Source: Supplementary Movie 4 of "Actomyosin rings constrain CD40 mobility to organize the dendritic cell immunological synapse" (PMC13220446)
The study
The authors place mouse bone marrow-derived dendritic cells on coated glass that mimics a T cell contact, and study how the receptor CD40 is distributed and moves there.

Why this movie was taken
It is a fluorescence recovery after photobleaching (FRAP) experiment filmed by TIRF, which shows only the cell surface touching the glass. According to its supplementary caption, an LPS-matured cell expressing CD40-mGFP sits on anti-MHCII-coated glass without CD40L. The main text instead cites Movie 4 for a plasma membrane dye (Cell Mask Deep Red), so the marker is not fully certain. Grey scale appears inverted: darker means more fluorescence. A rectangular band across the cell is bleached with a laser. Methods give one image every 20 s for 15 min after bleaching; the printed clock, read as min:s, runs from 00:00 ("Before") to 15:00 ("Recovery"). Scale bar 20 µm.

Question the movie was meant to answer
Does fluorescence return to the bleached band, how fast and how completely, and does this differ between cell centre and periphery?

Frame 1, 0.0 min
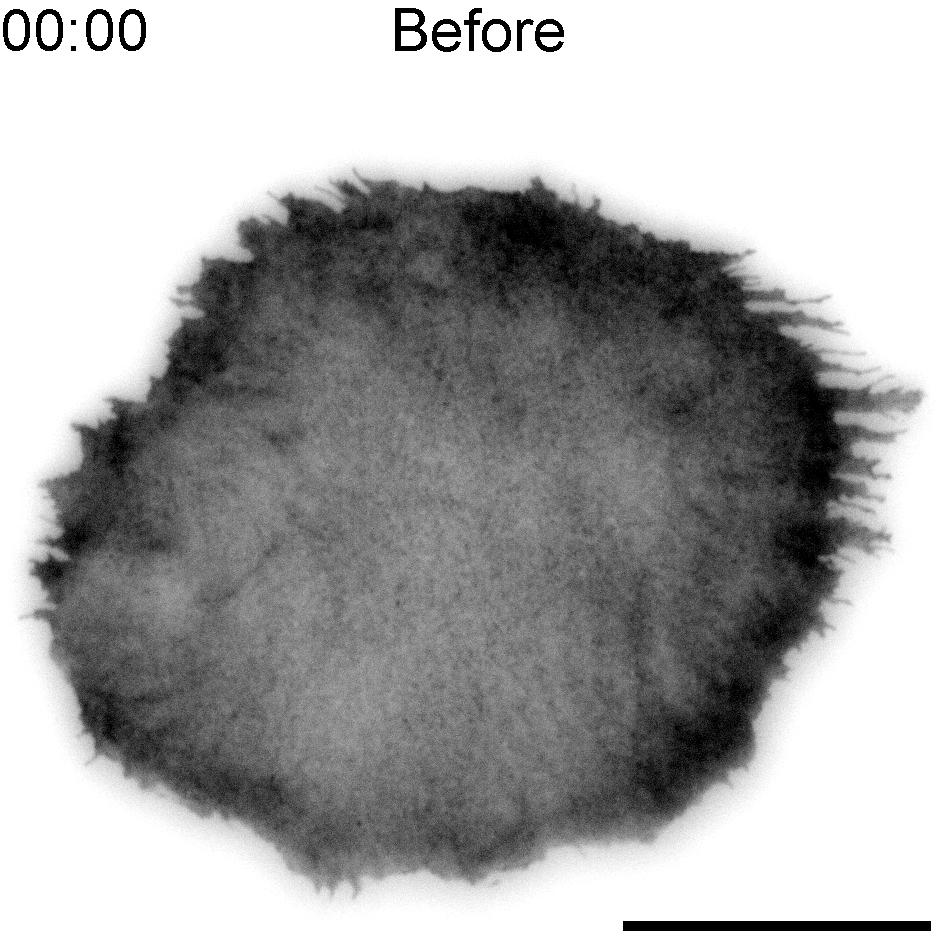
The dendritic cell has spread into a wide, flat contact, roughly 50 µm across, with the anti-MHCII glass standing in for a T cell. Maturation by LPS normally raises MHCII and CD40; the antibody holds MHCII, while CD40, a receptor that relays T cell help when it binds CD40L, should have no ligand here and be free to diffuse unless the actin cortex, clustering or other partners restrain it.

Before bleaching, the marker (probably CD40-mGFP, possibly a membrane dye) lines the whole contact. It is strongest in a broad, uneven rim and weaker but finely mottled through the centre, with no large central cluster. The rim may be enriched in receptor, but because TIRF reports only membrane near the glass, tighter adhesion or folded membrane there could give the same pattern. Thin processes cover much of the edge and are longest on one flank; they could be filopodia probing outward or retraction fibres left by a withdrawing edge, and one frame cannot tell which.

Bleaching a band will destroy fluorescence but leave the molecules in place, so any return must come from intact molecules moving in, by lateral diffusion from flanking membrane or by delivery from inside the cell. A lasting deficit would suggest an immobile fraction.

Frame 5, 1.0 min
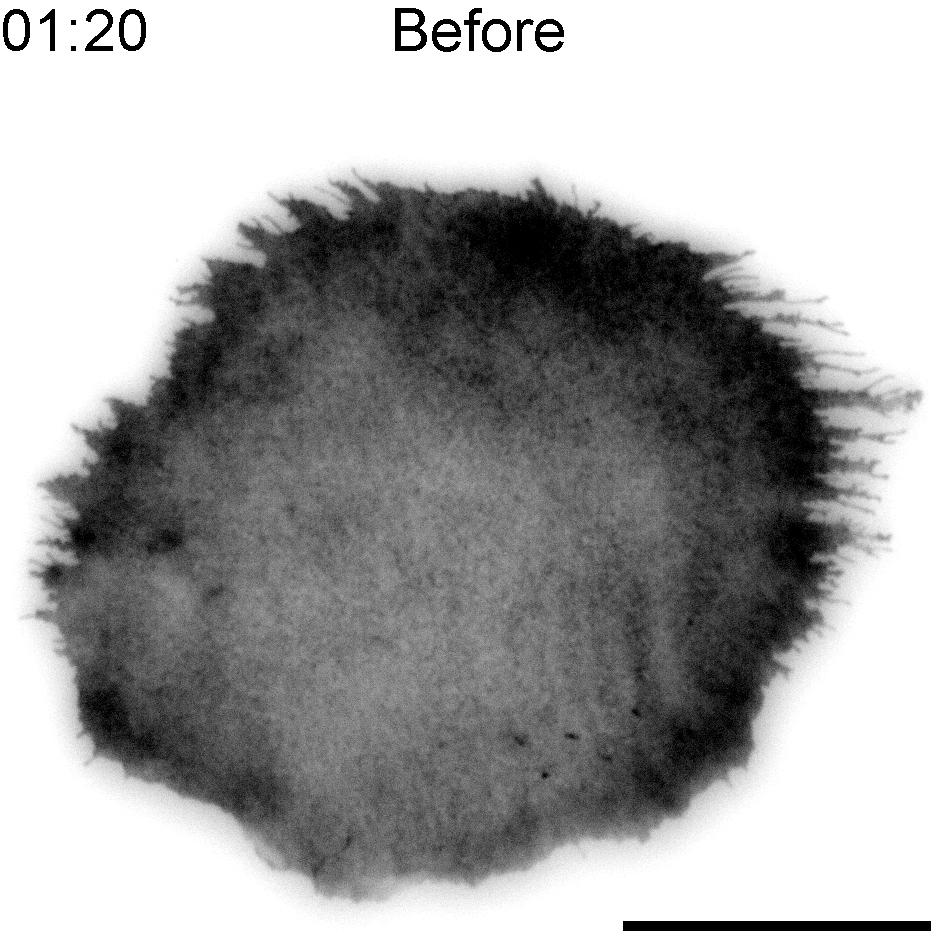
The dendritic cell is slowly withdrawing one side of its contact while staying anchored there, so the unbleached surface is not static. On the flank with the longest processes, the cell edge retreats by about 1 µm in 80 s, while the process tips stay in place and their shafts lengthen and thin at the base. That favours retraction fibres over outward-probing filopodia here: membrane is probably left stuck to anti-MHCII as actomyosin pulls the edge inward. The opposite upper edge shows a milder version, whereas part of the lower margin fills in between its spikes and advances slightly as a smooth lobe.

The whole contact gains signal, by about 8%, and the gain is similar on the retreating flank and elsewhere. This suggests membrane settling closer to the glass, or an illumination change, rather than marker gathering where the edge withdraws. A few compact spots appear in the lower contact only at 01:20, possibly vesicles reaching the glass or small membrane folds. No bleaching has occurred, so mobility is untested, but these shifts could later add to or mask recovery, especially at the periphery.

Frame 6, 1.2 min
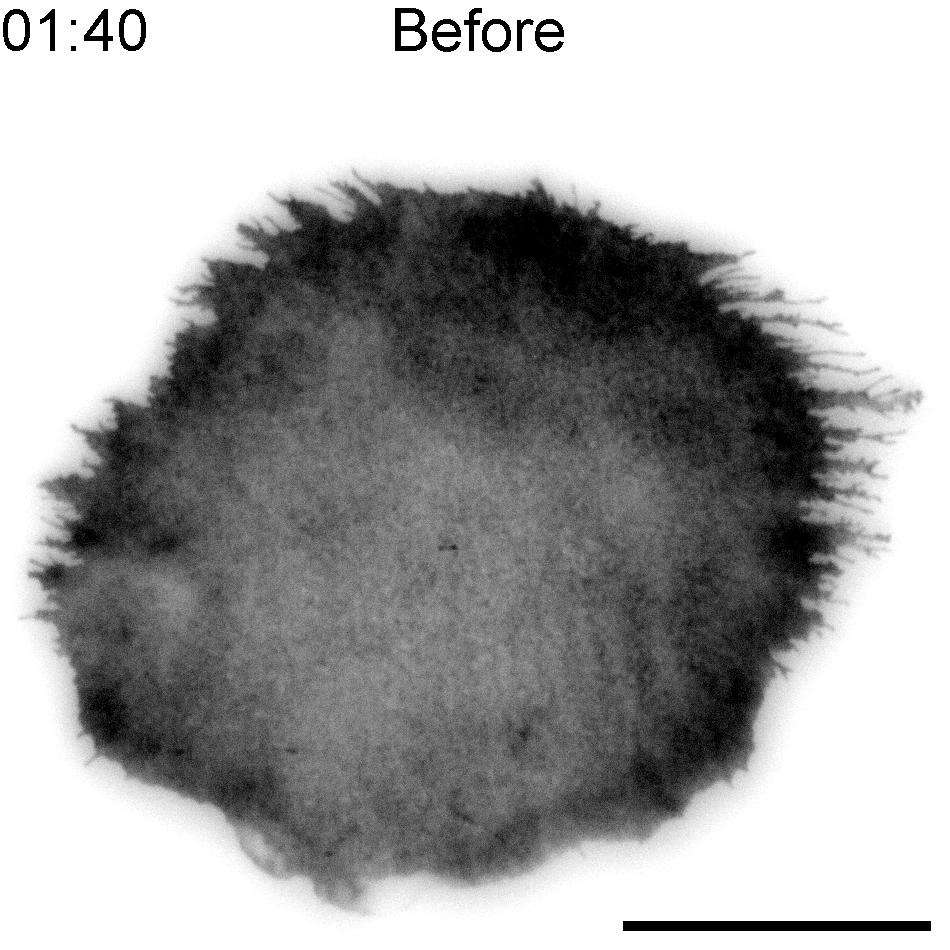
The dendritic cell now probes mainly along its lower margin, while the retreating flank nearly pauses. The fibre tips and shafts there have hardly moved in 20 s, so their anchorage to the glass holds. The lower lobe extends by about 1 µm at its tip, but beside it the sheet becomes pale behind a thin, marker-bearing edge. This suggests a lamellipodium, probably driven by actin assembly, that is partly lifting or ruffling rather than adhering evenly: membrane that leaves the TIRF layer dims without losing its marker.

The compact spots seen at 01:20 are gone or changed, and a short paired spot appears near the centre. Such turnover fits mobile vesicles visiting the glass better than fixed clusters or stable folds. One former spot now sits at a diffuse patch, possibly a vesicle that fused and spread its cargo, though membrane moving closer to the glass would look the same. The broad rim persists; CD40 mobility remains untested before bleaching.

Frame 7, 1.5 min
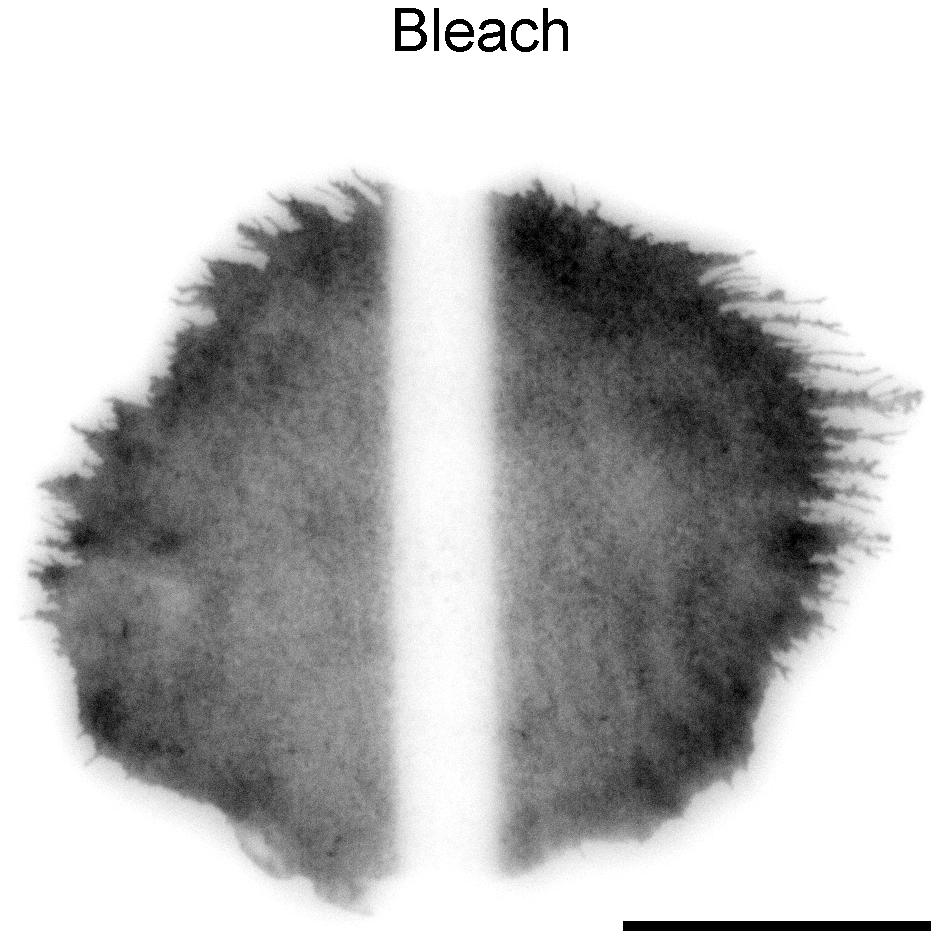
The dendritic cell keeps its membrane and receptors, but a strip about 7 µm wide, crossing the contact from rim to rim, has lost about 95% of its fluorescence to the laser. The outline, retraction fibres and lower lobe hardly move, so this is bleaching of the marker rather than detachment from the glass. Because the strip spans the centre and both edges, recovery in the two regions can be compared.

The strip's borders are soft, fading over 2–3 µm. Marker exchange during bleaching could produce this, but so could the laser's profile. The flanks also look paler, by about 11% almost everywhere, up to 20 µm from the strip and in centre and rim alike. Bleached molecules could not have spread that far in seconds, so a change in illumination or display is more likely than mobile molecules passing through the beam.

The central paired spot lay inside the strip and is no longer visible, which says nothing about its fate. In other cells, freely diffusing membrane proteins typically refill such a width within minutes, and lipid dyes usually faster. Recovery itself has yet to appear.

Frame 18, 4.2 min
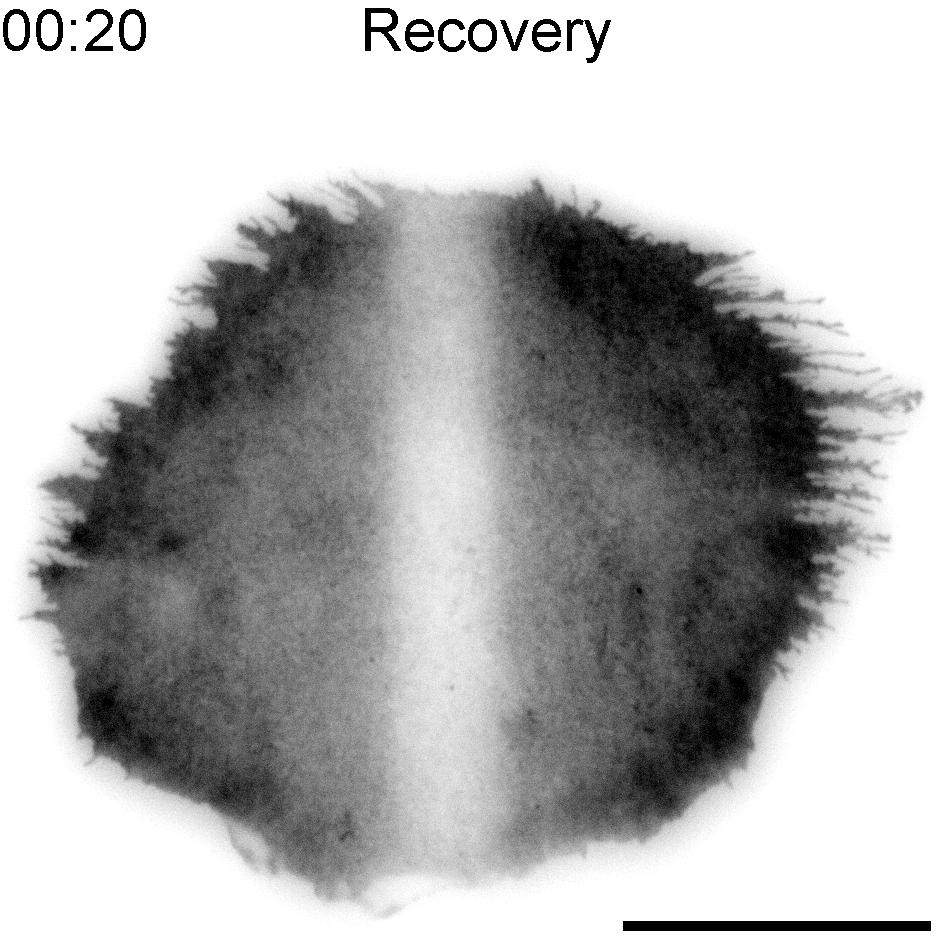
The marker is already flowing back into the bleached strip, 20 s after bleaching by the printed clock; the long bleach view was one held image, so it is not a lag before recovery. Marker comes mainly from the sides: the strip's sharp borders have spread into gradients several micrometres wide, as lateral diffusion would produce. A few compact spots within the strip could be vesicles bringing intact marker, but they hold well under 0.1% of its signal.

Refilling is uneven. The strip's axis has regained about a third of its prebleach signal at the upper rim, nearly as much at the lower margin, and only 20–25% in the middle. The rim also looks fuller because its membrane carried more marker, and membrane continuous with the upper cell surface may feed the edges too, so this need not mean faster diffusion there. This pace fits roughly 0.1–0.2 µm²/s. Phospholipid probes in other cells, followed over longer distances, move at about 0.2–0.5 µm²/s [PMC4265843], too close to identify the marker, and an immobile fraction cannot yet be judged.

The outline and retraction fibres barely move, so edge advance does not explain the refilling. The flanks' rim is dark again, making lasting stray bleaching an unlikely cause of its earlier paling.

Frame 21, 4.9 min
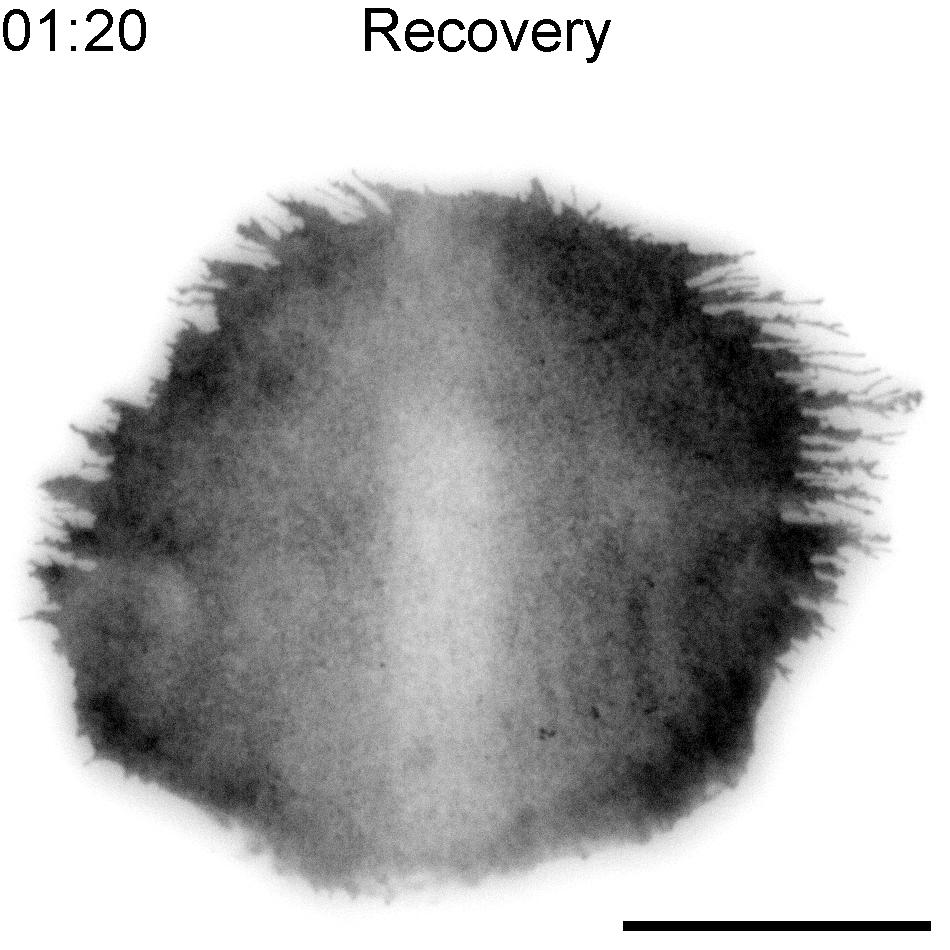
Intact marker keeps spreading into the bleached strip. By 01:20 its axis has recovered about half its prebleach signal at both ends and about 42% in the middle, so the whole strip is still visibly pale, most of all at its centre. The membrane beside the upper strip, especially on the side away from the long fibres, has paled as the strip filled. This fits lateral exchange, with bleached molecules moving out as intact ones move in, better than delivery from inside. The pace fits diffusion of about 0.1 µm²/s in the middle and nearer 0.2 µm²/s toward both ends, rough estimates plausible for a membrane protein. A faint step persists at the original bleach borders; free diffusion should blur it, so some molecules may be slow.

The edge between the long fibres creeps back by less than 0.5 µm while their tips hold, supporting retraction fibres. The pale pocket at the lower margin closes without net advance, probably as lifted membrane settles onto the glass. Compact spots shift and regroup outside the strip between frames, as mobile vesicles would, and contribute little to recovery.

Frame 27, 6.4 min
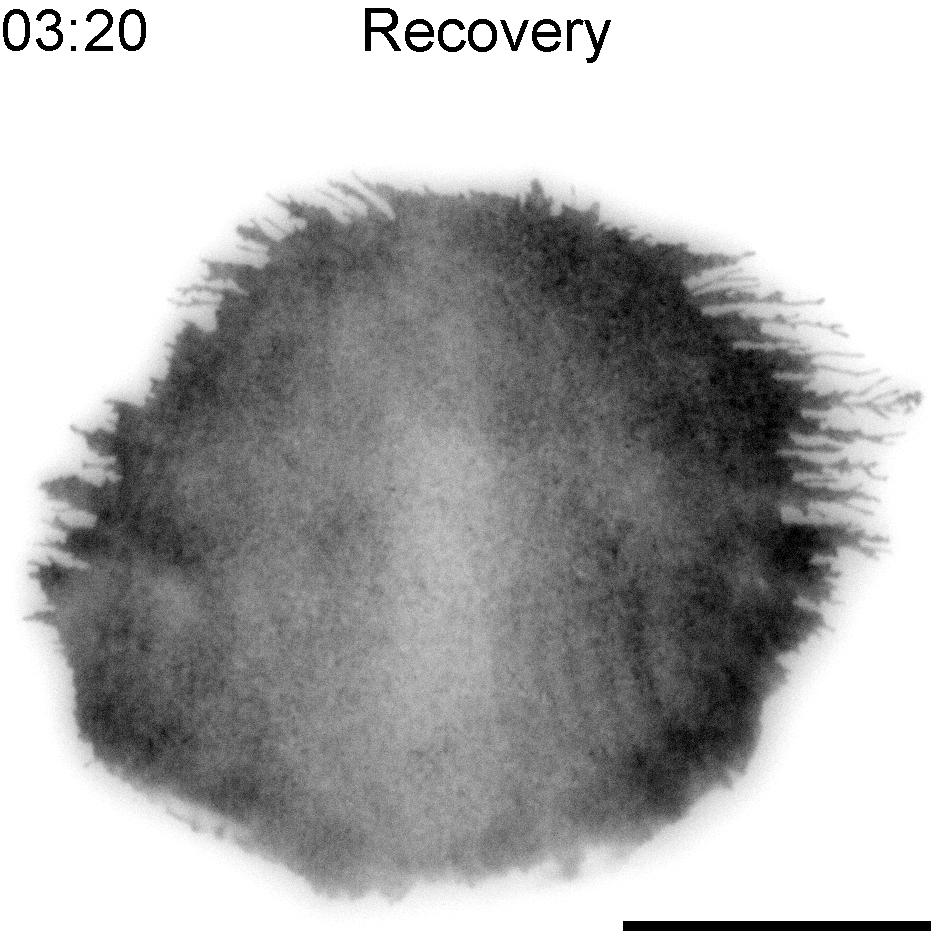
Intact marker is still diffusing into the bleached strip, but more slowly now that the steep early gradients have flattened. By 03:20 upper, middle and lower parts of the axis have all recovered to about 60–70% of their prebleach signal, so the middle has caught up. It nevertheless looks palest, about 40% below its flanks, because the flanks there are almost undiminished. Beside the upper strip the flank has itself paled, which helps that part blend in, although it remains 20–25% below its surroundings; the lower end blends better. The paling flank rim fits marker spreading inward, though photobleaching during imaging could contribute.

Diffusion at 0.1 µm²/s would leave a deficit of roughly 40% in the middle, close to what remains, so it need not mean an immobile fraction. The faint step on the side facing the long fibres still hints at some slow molecules.

Compact spots vanish within 20 s, and a new pair at 02:20 is equally brief, consistent with visiting vesicles. Dark streaks beside the strip persist in the same place as before bleaching, as anchored membrane ridges or fixed TIRF interference fringes would. Clefts between the fibres deepen slightly while their tips hold.

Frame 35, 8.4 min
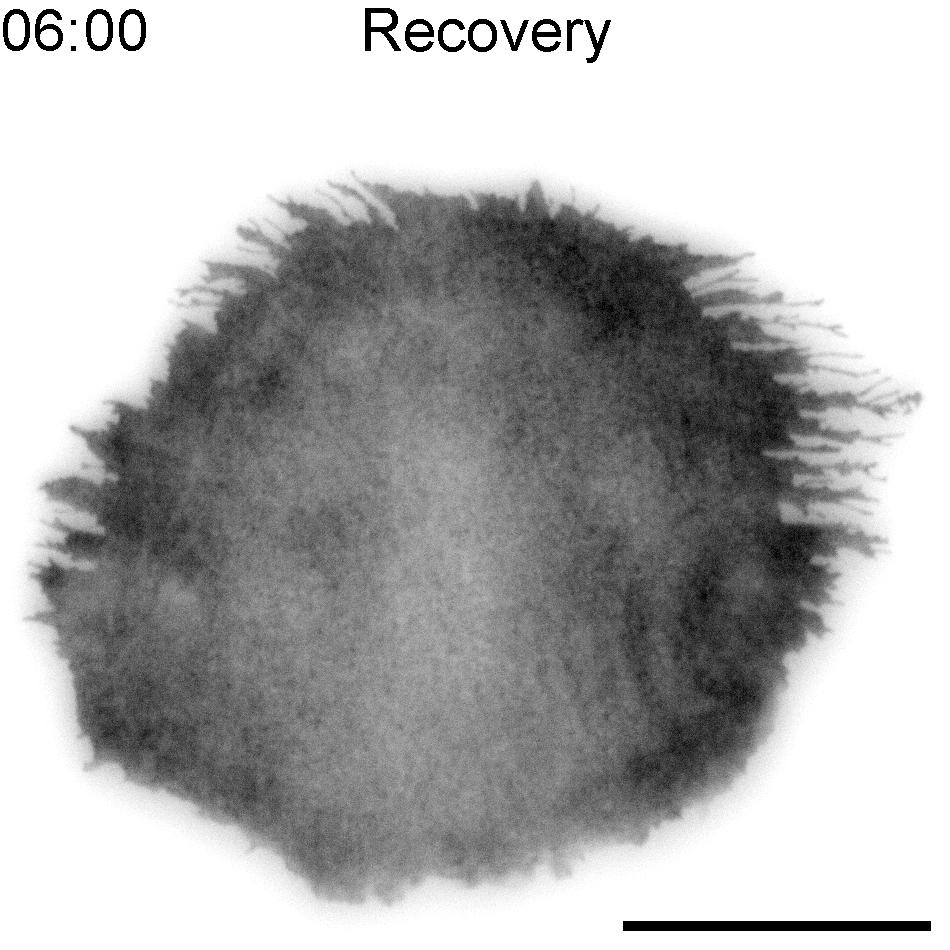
The middle of the bleached strip keeps gaining intact marker. By 06:00 it has regained nearly 80% of its prebleach signal and is only a faint, blurred pale zone, merging with the sparser membrane around it; the upper strip, at about 70%, no longer leads. Diffusion at 0.1 µm²/s would still leave a deficit near one third, more than the 20–25% that remains, so no immobile fraction is needed to explain it. The softening step on the side facing the long fibres means at least some molecules there are exchanging slowly rather than being fixed, although a trace remains, including near the upper rim.

Between the strip and the lower flank rim, dark bands run roughly parallel to the cell edge. The strongest has kept its place and contrast since before bleaching, while the one nearer the rim shifts by about 1 µm. A band that stays put while the edge retreats does not behave like membrane carried by a moving actin arc; it could be an anchored ridge, or a TIRF interference fringe, a known cause of uneven illumination [PMC4550233].

The lower margin briefly puts out thin, patchy ruffles around 03:40–04:20, which do not become lasting advance. Clefts between the anchored fibres deepen slightly, continuing the slow retraction.

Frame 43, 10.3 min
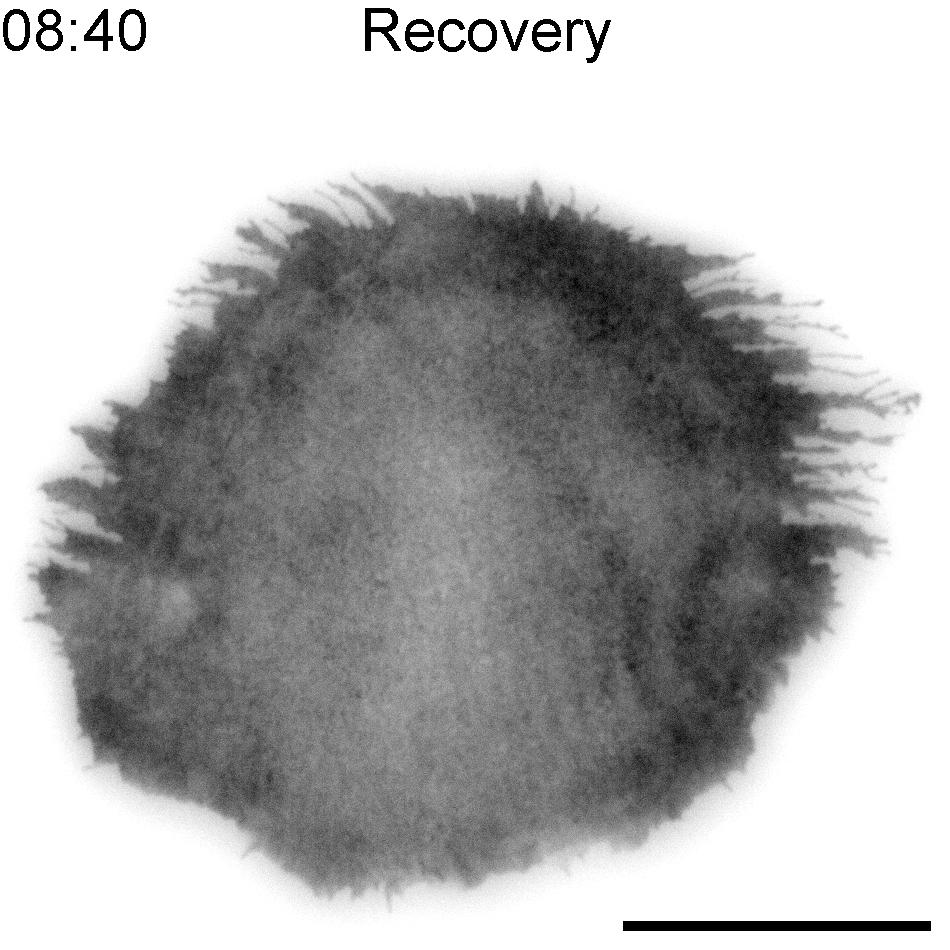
Exchange between the bleached strip and its flanks has become slow. The middle gains only about 5% of its prebleach signal between 06:00 and 08:40 and now stands near 80–85%, a broad, shallow pale zone grading into its neighbours. Any step left at the border facing the long fibres is no stronger than the ordinary mottling of unbleached membrane. Diffusion at 0.1 µm²/s would also add about 5% in this interval, so slow gain alone does not show an immobile fraction. The distant flanks have meanwhile fallen to about 90% of their prebleach signal, and the rim looks more even, which fits continued mixing of bleached molecules, though imaging bleach could contribute.

The cell now contracts mainly elsewhere. The lower flank edge has withdrawn by up to 1 µm, the lower margin has drawn in slightly and left short spikes, probably small retraction fibres, and one cleft opposite the long fibres has deepened. The long-fibre flank nearly holds still.

The two main dark bands stay in nearly the same places, with little change in contrast, so they give no sign of flowing with the cortex.

